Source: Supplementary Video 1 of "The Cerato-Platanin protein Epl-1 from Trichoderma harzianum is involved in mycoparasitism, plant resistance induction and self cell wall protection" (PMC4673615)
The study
T. harzianum is a biocontrol fungus that attacks other fungi. Epl-1 belongs to the cerato-platanin family of small secreted proteins. The authors delete epl-1, put it back fused to GFP, and compare the strains when they meet each other, plant-pathogenic fungi and bean plants.

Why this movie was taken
To follow tagged Epl-1 in living hyphae. The strain is RecEpl-1-GFP (the deletion mutant complemented with Epl-1 fused to GFP). Green reports Epl-1-GFP; the single panel appears to be a merge of light field (grey) and green fluorescence. The caption gives 20x magnification. Hyphae grew on a thin water-agar film at 32 °C; the methods give one image every 10 min during 24 h, but no clock or scale bar is visible. The text links the videos to growth in the presence of the pathogen Sclerotinia sclerotiorum; the caption does not say so, and no label shows whether it is in view.

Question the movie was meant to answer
Where is Epl-1-GFP in the hyphae, and does its distribution change over time?

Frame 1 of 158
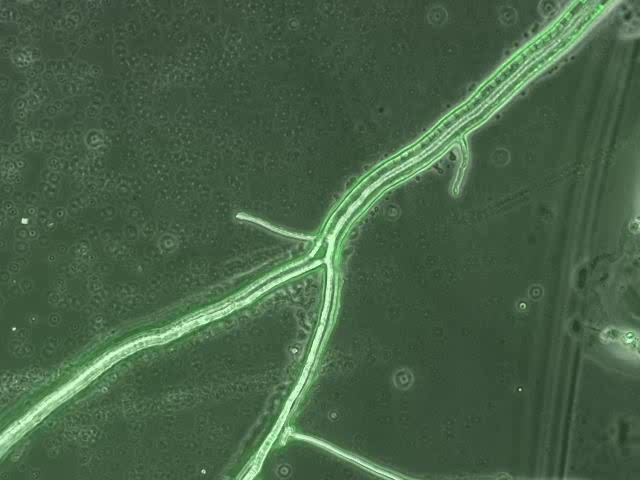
The fungus lives here as a network of hyphae, tubular cells that lengthen at their tips and add side branches. In filamentous fungi generally, secreted proteins enter the ER, pass through Golgi-like compartments and ride vesicles mainly to growing tips, where they are released into the wall and medium; some also leave at septa or along older walls. Cerato-platanins such as Epl-1 are small, cysteine-rich proteins found both in walls and in culture fluid, and plants can sense them. Restoring Epl-1 as a GFP fusion to the deletion mutant lets the movie test whether the protein stays in the cell, lines the wall or gathers at particular sites as hyphae grow.

At the start, the mycelium is already established: closely apposed, wide hyphae run together and then diverge, and thinner laterals, two with free ends in view, have emerged from them. Epl-1-GFP follows the hyphae along their length, strongest along their margins, with granular bodies inside the upper bundle and no clear cap at the free tips. This fits a wall or cell-periphery pool, but phase halos brighten the same edges in the merge, so wall and cytoplasm cannot be separated yet. The hyphae are probably Trichoderma; a Sclerotinia partner cannot be identified.

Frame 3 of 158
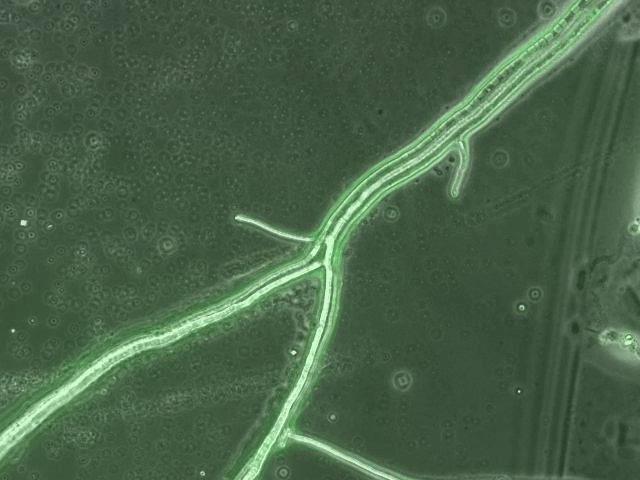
The two free-ended side branches are not extending: once the slight drift of the whole field is allowed for, both tips sit where they began, and no new branch has emerged. If the stated 10-minute interval applies, that is about 20 minutes without visible elongation. Actively growing fungal tips generally advance by micrometres per minute, so these laterals are probably paused or growing very slowly, with wall-building vesicles going mainly to tips out of view. Stress from handling or illumination could also slow them.

Epl-1-GFP keeps the same distribution, along the older hyphae and their margins, with no cap forming at either tip. A pool that persists without local growth fits protein retained in the wall or at the cell periphery, but does not exclude slow turnover or cytoplasmic signal. The upper hyphae's margins look smoother and the granules less crisp, probably because focus shifted slightly, so this is not evidence that Epl-1 has moved.

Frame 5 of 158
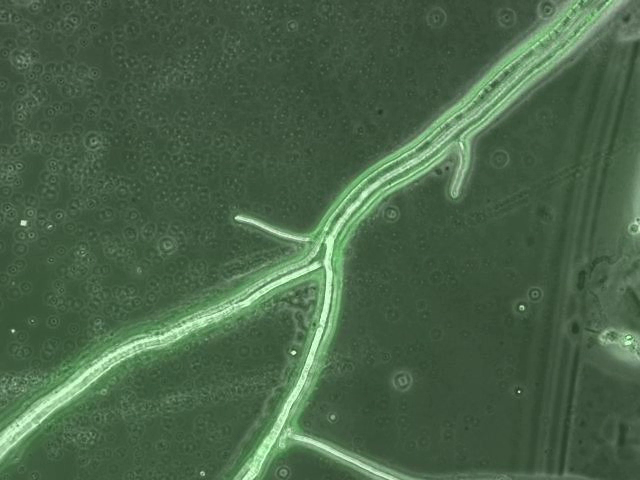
The laterals remain paused: neither free tip has advanced and no new branch has emerged, so the quiet period now spans about 40 minutes if the 10-minute interval holds. The older hyphae keep their shape and their contents show no sign of collapse or leakage, which argues against outright lysis but does not tell us whether these compartments are active.

Epl-1-GFP still follows the older hyphae, with no tip cap. The fringe beside the lower-left hypha and the upper bundle is broader and smoother than before. Wall detail and nearby granules soften with it, but particles away from the hyphae are as sharp as in the previous view, so something local to the hyphae is likelier than a focus change: probably water gathering around them, perhaps carrying secreted Epl-1. A narrow break across the descending hypha may be a septum; the fusion protein does not visibly concentrate there, giving no support so far for a septal pool.

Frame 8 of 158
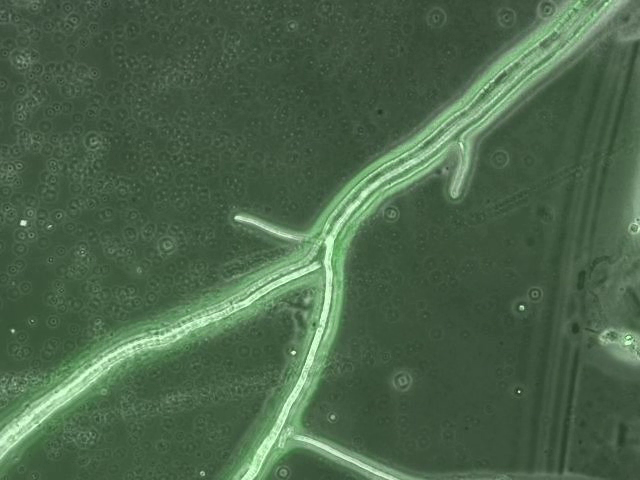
The older hyphae are gaining a still broader, smoother Epl-1-GFP-positive fringe, while the laterals stay paused with neither free tip advancing: about 70 minutes since the start if the 10-minute interval holds. The fringe widens gradually along both arms below the fork and along the upper bundle, veiling the debris in the fork and the base of the left lateral.

Particles away from the hyphae again stay equally sharp, so the change is local to the hyphae: a film of water or mucilage building up around them, perhaps carrying secreted Epl-1. That would fit a protein known from other cerato-platanins to be shed into the medium, but a changing meniscus could also spread phase halo and scattered fluorescence, and a hypha lifting slightly would blur its own edges. The laterals' fringe is fainter and mostly without GFP signal, so any Epl-1 outside the cell is probably associated mainly with the older hyphae.

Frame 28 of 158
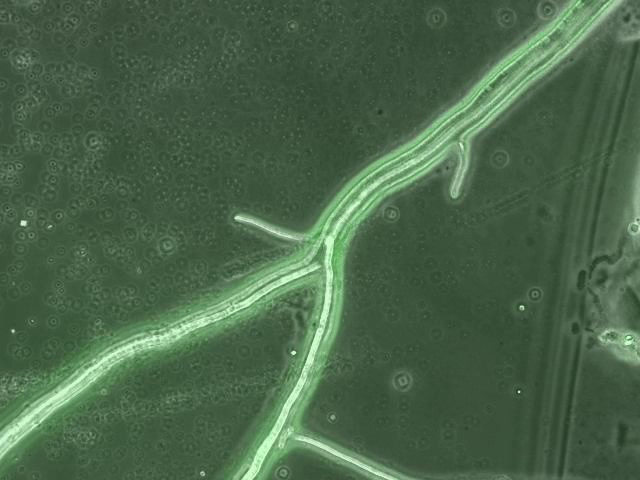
The fringe around the older hyphae turns out to be reversible. It goes on broadening for roughly another half hour, stays broad until about frame 20, then narrows gradually along the upper bundle, the descending hypha and the lower-left arm together. A particle beside the short lateral becomes veiled and then reappears. This weakens my earlier suggestion of a steadily building layer carrying secreted Epl-1. A water film swelling and draining around the hyphae, or a small change in their height, explains the reversal more simply, although soluble Epl-1 in that film remains possible.

As the fringe retreats, Epl-1-GFP still follows the bundle in lengthwise bands. A lasting pool in or near the walls fits, but the bands also coincide with phase-bright edges. The signal brightens in a single step at the end, but by a similar fraction in the cell-free background, so the merge scaling or lamp changed rather than the protein. Neither free tip has advanced or gained a cap after about 4.5 hours, if the interval holds, so these laterals look arrested rather than briefly paused. A dark, beaded outline becomes clearer in the material beyond the scratches; it could be fungal or debris exposed by drainage, and is not identifiable as Sclerotinia.

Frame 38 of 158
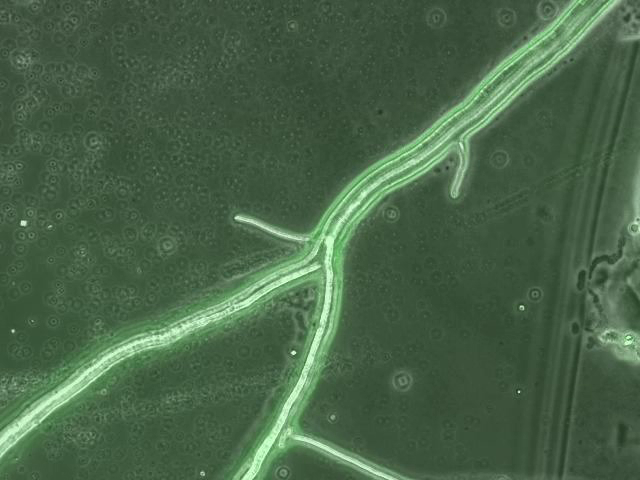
The film around the older hyphae is still draining, along the arms below the fork as well as the upper bundle. The fringe shrinks gradually over about 100 minutes, if the interval holds, and passes half of its fall within the first hour at every place, the arms at most about 50 minutes behind the bundle. Dark granules in the fork, beside the short lateral and along the bundle become clearer as it goes. Particles away from the hyphae keep the same sharpness, which supports a thinning water layer over a field-wide focus change, although hyphae settling onto the agar could look similar.

Epl-1-GFP remains along the hyphae and in sharper lines at the bundle's margins, so most of the signal does not leave with the fringe. That favours a retained wall or cell-periphery pool, but the phase-bright edges sharpen too. The weak remaining fringe could still hold some soluble protein.

Neither free tip has advanced or gained a cap after about 6 hours, strengthening the case for arrest. The older hyphae keep their outlines, with no visible collapse as the film thins.

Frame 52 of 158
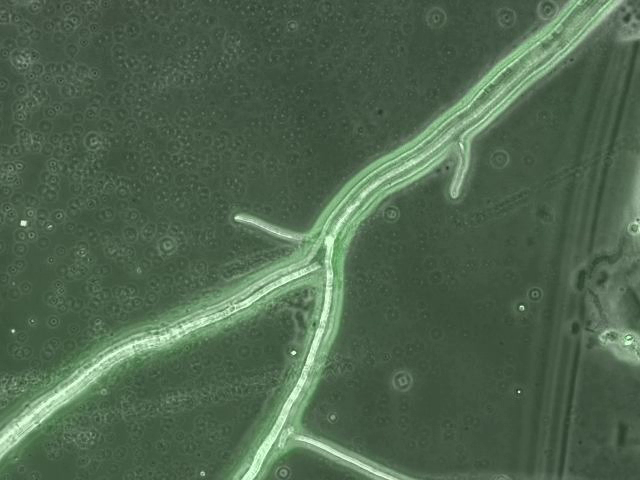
The film around the older hyphae finishes draining and then swells again, so the hyphae are going through a second cycle of wetting rather than drying steadily. For about 80 minutes, if the interval holds, the fringe keeps shrinking along the upper bundle and both arms, the lines at the bundle's margins sharpen, and the dark beaded outline beyond the scratches reaches its clearest. Within roughly the last 50 minutes the fringe rebroadens much faster than it drained, the marginal lines soften, and the beaded outline is veiled again. Condensation or water drawn up along the hyphae probably drives this; exuded fluid or a change in hyphal height remains possible.

Epl-1-GFP signal drops along the hyphae during the rewetting, but in one step of about a fifth that also affects the cell-free background while the light-field background brightens, so lamp or merge scaling is likelier than protein loss. The returning fringe gains mostly light-field brightness, further weakening my idea that it carries much secreted Epl-1.

Neither free tip has advanced or gained a cap after about 8.5 hours, and the older hyphae remain intact.

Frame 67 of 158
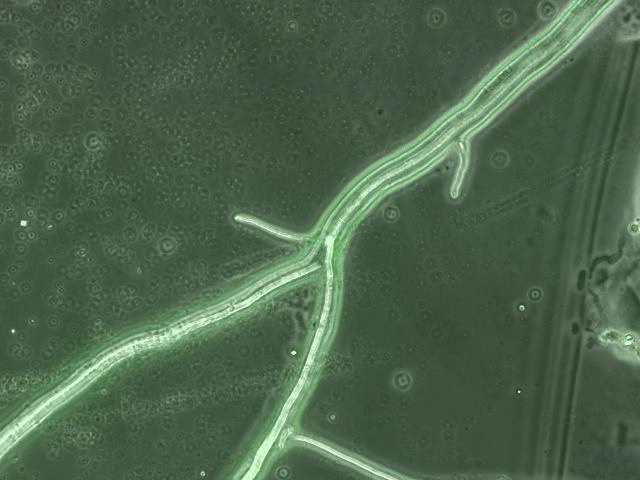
The film around the older hyphae is draining a second time. The fringe goes on swelling slightly, stays broad for roughly the first 80 to 90 minutes of this 150-minute interval, if the 10-minute spacing holds, then narrows gradually along the upper bundle, the descending hypha and the lower-left arm together. By the end each has lost about a quarter to a third of what will prove reversible in its fringe. A shared timing suggests that the whole patch responds to one outside cause; humidity or temperature cycling in the chamber probably drives it, though hyphae changing height remains possible. The dark beaded outline beyond the scratches also begins to reappear, but still cannot be assigned to Sclerotinia.

As the film thins, Epl-1-GFP is again seen in narrow lines along the bundle's margins, in the same places as before. A retained wall or cell-periphery pool still fits, with no clear redistribution, although phase-bright edges sharpen too.

Neither free tip has advanced or gained a cap after about 11 hours, and the older hyphae show no collapse.

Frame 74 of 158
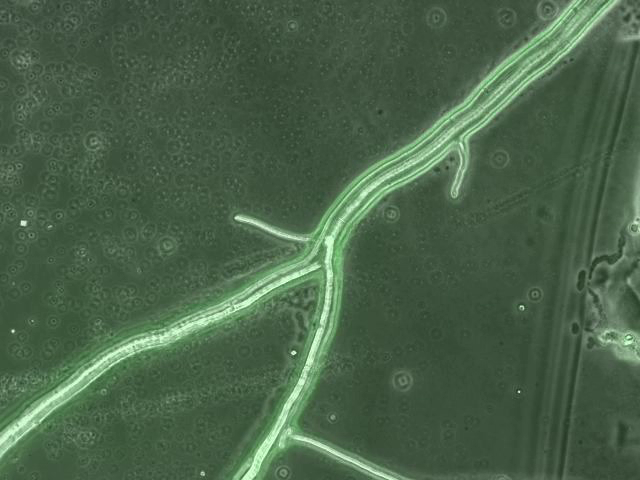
The second drainage gathers pace along the upper bundle and both arms below the fork at once. Over about 70 minutes, if the 10-minute interval holds, the fringe draws in everywhere, passing the midpoint of its fall within about 50 minutes from place to place and with no fixed order. The left lateral's base, the dark granules in the fork and those beside the short lateral sharpen as it does. A second, similar cycle fits a water film responding to chamber humidity better than growth or a burst of secretion. Hyphae settling onto the agar could still contribute.

Epl-1-GFP remains along the same hyphae and bundle margins after this second retreat. A retained wall or cell-periphery pool therefore still fits, although the sharpened phase edges prevent a firm assignment, and some signal persists in the lower-left arm's remaining fringe.

Both free tips stay in place without a cap after about 12 hours, and the older hyphae keep their outlines, so neither wetting cycle has visibly restarted growth here.

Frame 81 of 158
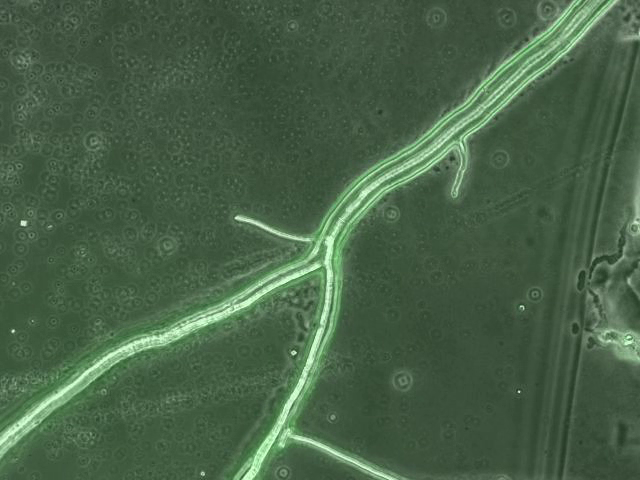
The hyphae now look slightly slimmer as the second drainage continues, so drying may be reaching the cells as well as the film around them. Over about 70 minutes, if the interval holds, the bright bodies of the descending hypha and both laterals gradually narrow, and a dark lengthwise line becomes more continuous within the lower-left arm. Water loss lowering turgor could make hyphae thinner in this way, but a thinning film also changes phase halos and apparent width, so true shrinkage is only a possibility. Their paths and branch junctions are unchanged, with no collapse.

Epl-1-GFP stays along the same hyphae and bundle margins, with the weak fringe of the lower-left arm persisting. This again fits a retained wall or cell-periphery pool, without showing whether the protein is still being secreted. Neither free tip has advanced, retracted or gained a cap after about 13 hours, so these laterals still appear arrested.

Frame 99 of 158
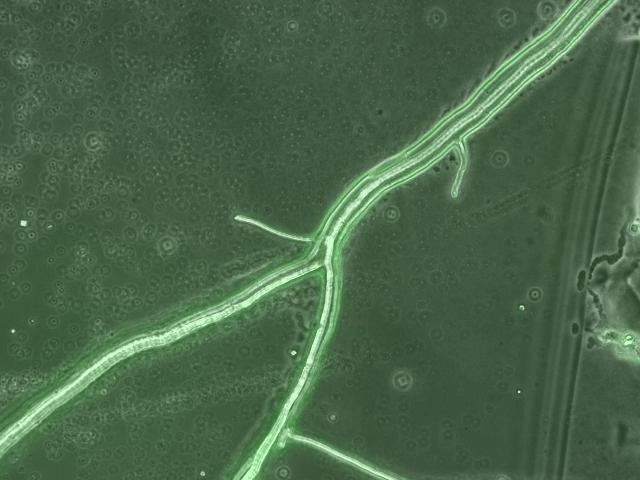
A short compartment of the bundle's outer hypha has abruptly flattened. The second drainage first runs to its end, about 140 minutes into this three-hour interval if the 10-minute spacing holds, and the hypha keeps its outline throughout. The film then begins to swell again, and about 20 to 30 minutes into this rewetting, in a single step, the stretch between the fork and the short lateral draws inward. Normal margins resume sharply at both of its ends, where cross-walls probably lie; the companion 40x video of the same hyphae shows a line across the hypha at each end. So sudden a change, confined to one length of cell, fits one compartment losing its turgor or rupturing better than slow slimming. Damage built up during drying and osmotic shock on rewetting are both possible causes. My "no collapse" no longer holds locally, although the neighbouring hyphae keep their outlines.

Epl-1-GFP follows the margin inward, with no cloud escaping beside it. That fits protein retained in the wall or cell periphery, although phase-bright edges move too. Both free tips remain stationary and capless after about 16 hours.

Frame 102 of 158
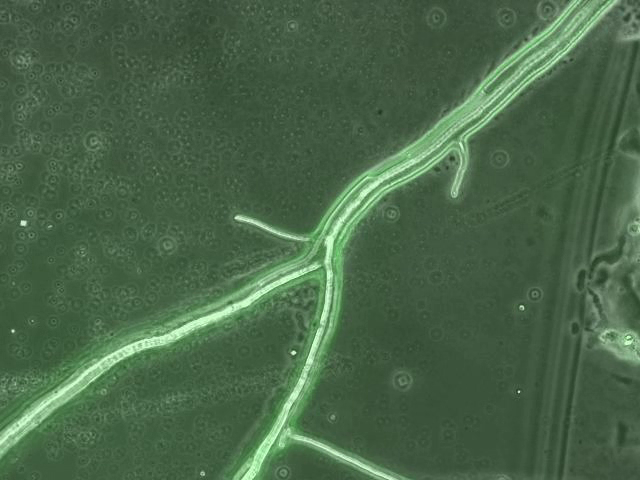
The outer hypha of the bundle is failing one compartment at a time. The first flattened stretch holds unchanged for about 20 minutes if the 10-minute interval applies; then, in one step, two more stretches of the same hypha fail: the next one up the bundle, and one farther along, where the hypha runs beside the left arm well away from the fork. Bright margins and dark inner lines give way to a flat, smooth band that ends abruptly, probably at a septum. The stretch between these two failures, through the fork, is still intact, so damage is not simply passed from each cell to its neighbour.

The film is swelling meanwhile, so osmotic stress on rewetting, or damage from the earlier drying that shows only now, is a likely trigger. In related ascomycetes, Woronin bodies plug septal pores beside damage (PMC10023807), which could explain the delay and sharp boundaries.

Epl-1-GFP now spans the upper failed compartment's width, with no cloud outside. In the companion 40x video, small spots at the ends of the first compartment brighten as it and its neighbour fail, perhaps folded wall or protein gathered at the septa. Both free tips remain stationary and capless.

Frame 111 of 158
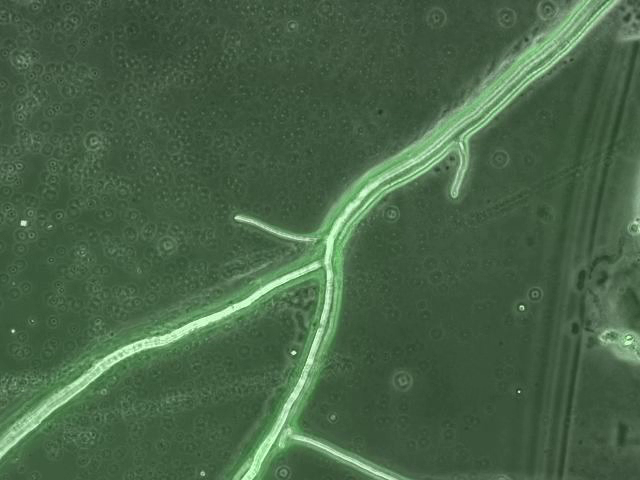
The outer hypha of the bundle goes on failing compartment by compartment until the whole length in view has flattened. Within one step (10 minutes if the interval holds), the stretch just above the fork loses its paired margins, together with its continuation beside the near part of the left arm. The uppermost stretch holds for about another 40 minutes, then flattens; the farthest stretch along the left arm goes last, at the end of this interval. The stretches in the bundle pass briefly through a stage with a dark lengthwise gap along their former place. The film swells through most of this, and the neighbouring hyphae keep their margins, so neither drying nor rewetting alone explains why this hypha fails; it was probably older or already weakened, and septa probably delay each failure.

The outer edge of Epl-1-GFP jumps inward in the same steps, narrowing the bundle's signal by about a fifth to a quarter, and signal persists in the flattened band with no outward cloud. It fits wall-bound protein carried inward, though dried contents could also trap it. Both free tips remain stationary and capless after about 18 hours.

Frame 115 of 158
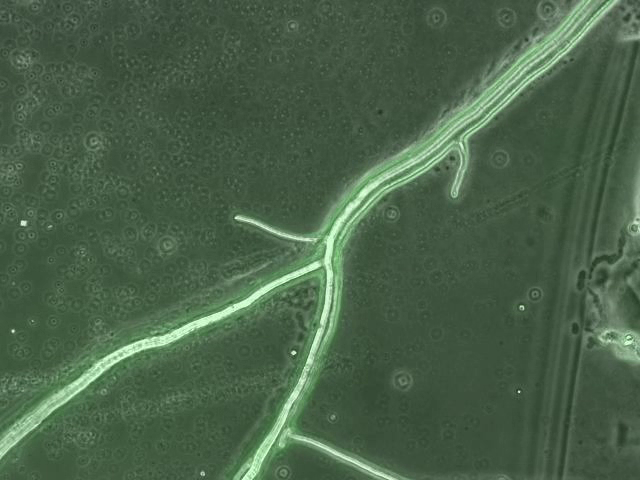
The film around the hyphae starts to drain a third time, and the bundle's outer hypha stays flattened as it does. Over about 40 minutes, if the 10-minute interval holds, the fringe draws in, most clearly in the second half, and the dark beaded outline beyond the scratches sharpens. Narrow lengthwise lines appear at the outer side of the bundle, but they lie inward of where the hypha's margin used to be: they are probably the thin remnant pressed against its neighbour and that neighbour's own edge, seen more clearly through less water. The paired margins beside the left arm do not come back either, so there is no sign of refilling.

A dark line opens between the descending hypha and the strand beside it, perhaps because water leaves the groove or the hypha slims slightly.

Epl-1-GFP keeps its new, narrower outline along the bundle, fitting protein held in the wall or in dried remains. It dims by nearly a fifth in one early step, but the cell-free background does too, so this is not evidence of protein loss. Both free tips remain stationary and capless after about 19 hours.

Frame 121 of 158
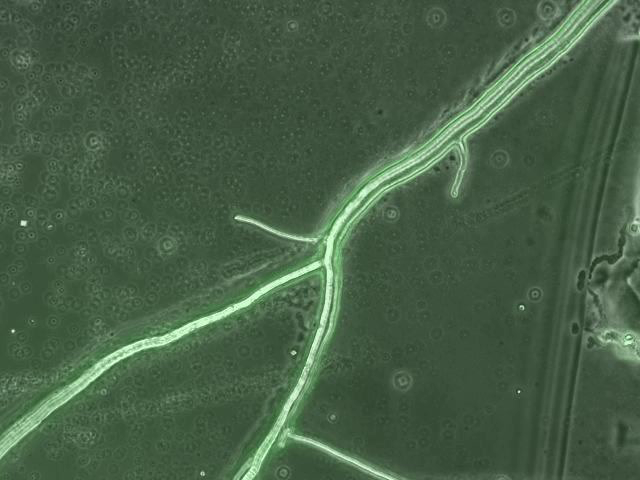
The third drainage continues gradually, and it bares the space that the failed outer hypha used to fill. Over about an hour, if the 10-minute interval holds, the fringe draws in, the bundle's outer margin moves slightly further inward, and a dark gap begins to open between the bundle and a faint ridge along the hypha's former edge, probably debris or a sheath left on the agar. The hypha's remnant shows as a narrow line against its neighbour, so the collapse persists through drying. The lower-left arm's bright body also narrows, with lengthwise lines emerging in its lower stretch. Slimming accompanied the second drainage too, so water loss from these intact cells is plausible; thinner phase halos would give much the same look, so true shrinkage there remains unproven. No further stretch changes abruptly.

Epl-1-GFP runs in narrower lines along the surviving margins and the remnant, and a weak signal persists beside the lower-left arm. This still fits protein held in the wall or cell periphery, with no new site of accumulation. Both free tips remain stationary and capless after about 20 hours.

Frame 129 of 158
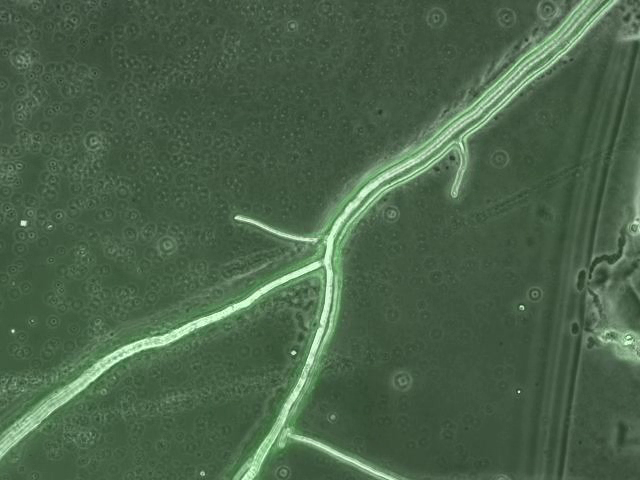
The third drainage reaches its limit and turns. Over the first 40 minutes or so of this 80-minute interval, if the 10-minute spacing holds, the fringe draws in a little more, the laterals and the lower-left arm are at their slimmest, and the dark gap left by the failed outer hypha is at its deepest. The fringe then begins to return: by the end the gap is filling and the bundle's edges are slightly softer. The hyphae therefore do not settle into water balance with the chamber air; the film is already entering another wetting. No stretch changes abruptly, so there is no further compartment failure, and the flattened hypha does not regain its width.

Epl-1-GFP stays along the same margins, along the remnant and in the lower-left arm's weak fringe. The hyphae look paler at the end, but the cell-free background brightens too, so light-field brightness is likelier than protein loss. Both free tips remain stationary and capless after about 21 hours, so the persistent signal does not depend on visible growth here.

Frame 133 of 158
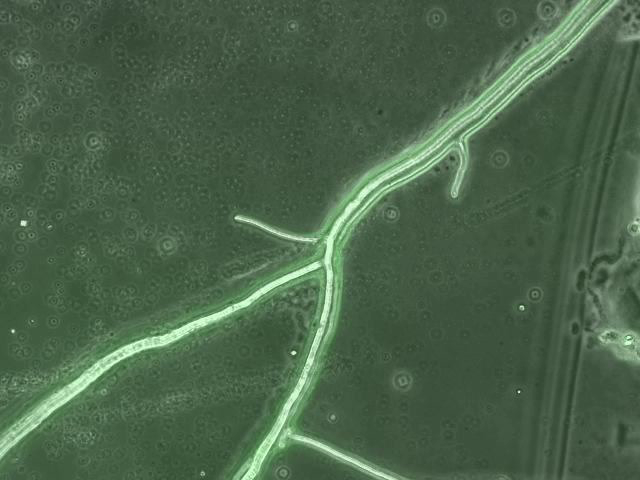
The film around the older hyphae is swelling again after the third drainage. Over about 40 minutes, if the 10-minute interval holds, the fringe becomes smoother along the upper bundle, the gap left by the failed outer hypha fills in, and the dark beaded outline beyond the scratches fades, as it did during the earlier rewettings. Along the lower-left arm the change begins with a jump: in a single step its body brightens and its fine lines soften over much of its length, while the background stays the same. Water may have spread suddenly along the arm, or the hypha shifted slightly in height. Nothing yet shows that the intact hyphae are taking up water and regaining volume, and the flattened hypha does not recover.

Epl-1-GFP keeps to the same hyphae and margins, with no new accumulation or outward cloud; this still fits a retained wall or cell-periphery pool, but does not separate it from cytoplasmic protein. Both free tips remain stationary and capless after about 22 hours.

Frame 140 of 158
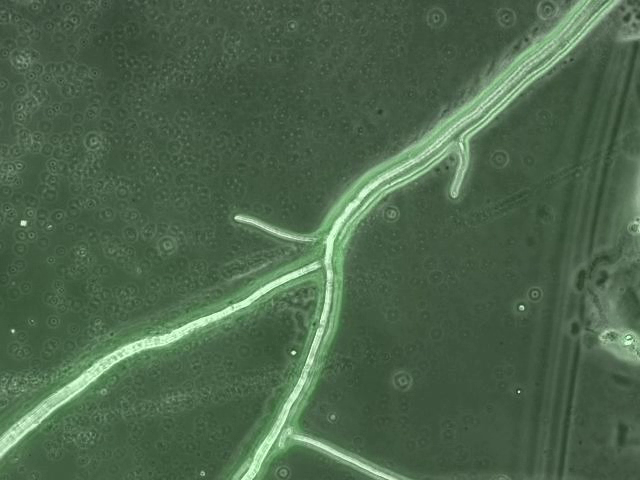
The film around the older hyphae is swelling for a fourth time, confirming the turn seen earlier. Over about 70 minutes, if the 10-minute interval holds, the fringe rebroadens gradually along the upper bundle and the arms below the fork, most clearly in the second half, while the beaded outline beyond the scratches loses contrast again.

The remnant of the bundle's outer hypha is wetted with it: the fine lines at the bundle's outer side merge into a broader, smoother band. The band stays narrower than the intact hypha was, and the paired margins that mark a filled hypha do not reappear, so water around or soaking into a collapsed wall is likelier than true recovery. This gradual, reversible smoothing differs from the single-step failures seen earlier.

Epl-1-GFP signal spans the smoother band and remains along the bundle's margins, with no separate accumulation or outward cloud. A retained wall or cell-periphery pool still fits, but the broader signal may be scattered light. Both free tips remain stationary and capless after about 23 hours, so rewetting has not visibly restarted growth.

